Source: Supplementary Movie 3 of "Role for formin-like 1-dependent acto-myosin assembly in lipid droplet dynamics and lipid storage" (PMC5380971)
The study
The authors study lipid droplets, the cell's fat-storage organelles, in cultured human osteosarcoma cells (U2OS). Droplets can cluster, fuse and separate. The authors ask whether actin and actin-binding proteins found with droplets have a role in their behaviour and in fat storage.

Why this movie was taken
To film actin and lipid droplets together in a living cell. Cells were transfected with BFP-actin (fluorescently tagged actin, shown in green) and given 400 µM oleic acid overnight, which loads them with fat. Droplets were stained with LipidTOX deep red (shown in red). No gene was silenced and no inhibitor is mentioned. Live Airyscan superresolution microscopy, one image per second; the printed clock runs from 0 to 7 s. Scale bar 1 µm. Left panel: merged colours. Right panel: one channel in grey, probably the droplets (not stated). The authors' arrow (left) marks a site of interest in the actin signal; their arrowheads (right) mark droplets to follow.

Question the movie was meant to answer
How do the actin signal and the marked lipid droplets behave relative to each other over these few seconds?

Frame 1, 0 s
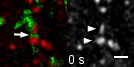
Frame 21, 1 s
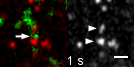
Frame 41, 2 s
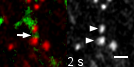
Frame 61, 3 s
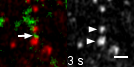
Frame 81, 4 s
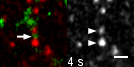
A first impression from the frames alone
A stationary actin patch remodels at the droplet junction for seconds, then is left behind as the lower droplet departs. Frames: BFP-actin sits in the junction from 0 s. It is concentrated at 1 and 3 s, looser at 2 and 4 s, compact at 5 and 6 s, and about half as bright at 7 s. The droplets keep a centre spacing of about 0.85 to 0.9 µm through 4 s, then part to about 1.15 to 1.3 µm. The patch barely moves and stays nearer the upper droplet, with clear space before the lower one. Established: actin assembles and turns over within seconds and can push membranes or carry myosin. Inference: the patch may belong to the upper droplet or the trunk and may have weakened a contact or given a brief push, rather than pushing throughout. Its late loss would suit disassembly once the contact is gone.

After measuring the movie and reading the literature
Actin speck stays as fat droplet departs
In one filmed event, a small actin speck holds its place between two fat droplets while one moves off; the authors already show and plot this event, and whether the actin helps the droplets part cannot be told from the film.

Lipid droplets in fat-loaded cells touch and part. The authors propose that brief actin and myosin structures at the contact help them part. This movie is their actin example: one event, eight different images.

What cannot be settled comes first. Whether actin caused the parting needs actin inhibition, volume imaging and many events, none of which these files provide. Within the movie, the evidence leans away from a push. The speck is brightest at 1 and 3 s and does not brighten when the droplets part at 4 to 5 s. The neighbouring cluster moves first, and the lower droplet parts from it by a similar distance with little actin between them. Among four droplet pairs read, actin in the gap did not track separation. These are few pairs, some with hand-read positions.

What is seen: the marked droplets stay 0.86 to 0.96 µm apart through 4 s, then 1.16 to 1.33 µm. The speck holds its place, within about a pixel (0.07 µm), in seven of eight images, tracked without a fixed window; in the first it is broader and joined to the trunk. Drift does not explain this. The claim that it stays nearer the upper droplet is wrong: it is nearer the lower one through 3 s.

The remodelling is weak. After scaling by the trunk, mean brightness varies like other actin in the same images (44th percentile), though the brightest point flickers more (95th). The last-image loss sits at the 11th to 18th percentile. The background is cut to zero, which hides faint actin.

In the paper's favour, FMNL1 foci mark over 60% of 155 partings and NMIIa about half of 136. These count other proteins, not actin. The authors also suggest the structure may prevent rejoining; actin still in the gap after parting would suit that, untested.

One of two other actin-labelled movies shows a patch that stays and then fades; the other shows shifting strands.

Supplementary Fig. 4c shows this site and 4d plots the actin peak at 0 s and a smaller one at 7 s left nearer the upper droplet. The plotted four-fold fall depends on line placement. Three droplet searches found no separate report of a fixed junction speck, but what remains new is a detail of one event. I score it low.

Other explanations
On cause, these share 100% with the 30% above:
1) Bystander actin, droplet moved by other forces or by moving out of plane: 55%. For: the right-hand neighbour moves about 5 px at 2 to 3 s, before the lower droplet moves the same general way, and the lower droplet then closes the distance to it. Droplets change brightness and shape, and an extra one appears at 6 to 7 s. Against: only 1 event, hand-read neighbour positions; top and left droplets do not share the move, so it is not stage drift.
2) Actin as a spacer that stops rejoining, named by the paper for FMNL1 with actin and NMIIa: 15%. Seen: actin remains in the gap at 5 to 7 s. Untested: whether rejoining would otherwise occur.
Separate question, is the flicker and last-image dimming more than ordinary actin change, noise, fading and thresholding: 65% that it is not. For: percentiles; background cut to zero and total green falling from 55483 to 31926. Against: 95th percentile for peak steps.
Separate question, actin above or below the contact: not excluded, single plane.

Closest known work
PMC5380971 (source, opened): the same event, same figure; left over are only immobility and flicker, in 1 event. PMC9368945 (opened, passages): ARP2/3 links droplets to F-actin and MYH9 in HeLa cells and states in its introduction that local actin aggregation regulates separation of clustered droplets in U2OS; no followed junction patch in the passages read. PMC11245118 (opened, passages): INF2 actin at ER contacts just before fission of mitochondria, endosomes and lysosomes; other organelles, fission not parting. PMC5056443 and PMC11076292: abstracts only, actin cycling and FMNL1 at mitochondria.

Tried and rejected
Stage drift: rejected, trunk shift no more than 0.8 px. Droplet-panel registration jumps up to 5 px at 7 s because droplets rearrange, so it was not used. Immobility as an artefact of the fixed window: rejected for 1 to 7 s, upheld as a limit at 0 s. Arrow over the patch: at most 6 window pixels touched. Patch as mere trunk tip: joined above threshold at 0 s only. Junction flicker as special: not supported by the mean, borderline for the peak. Actin rise timed to parting: not seen. Other pairs: T0-T1 (the two droplets at the top of the field) also widens from 10.8 to about 15 px with gap actin 0 to 80; T1-U (the nearer of these and the marked upper droplet) has gap actin 61 to 186 and does not widen lastingly (19.0 to 17.0 px), so gap actin does not track separation among the 4 pairs read. Cytochalasin movie: no actin channel, unmatched fields, not scored.

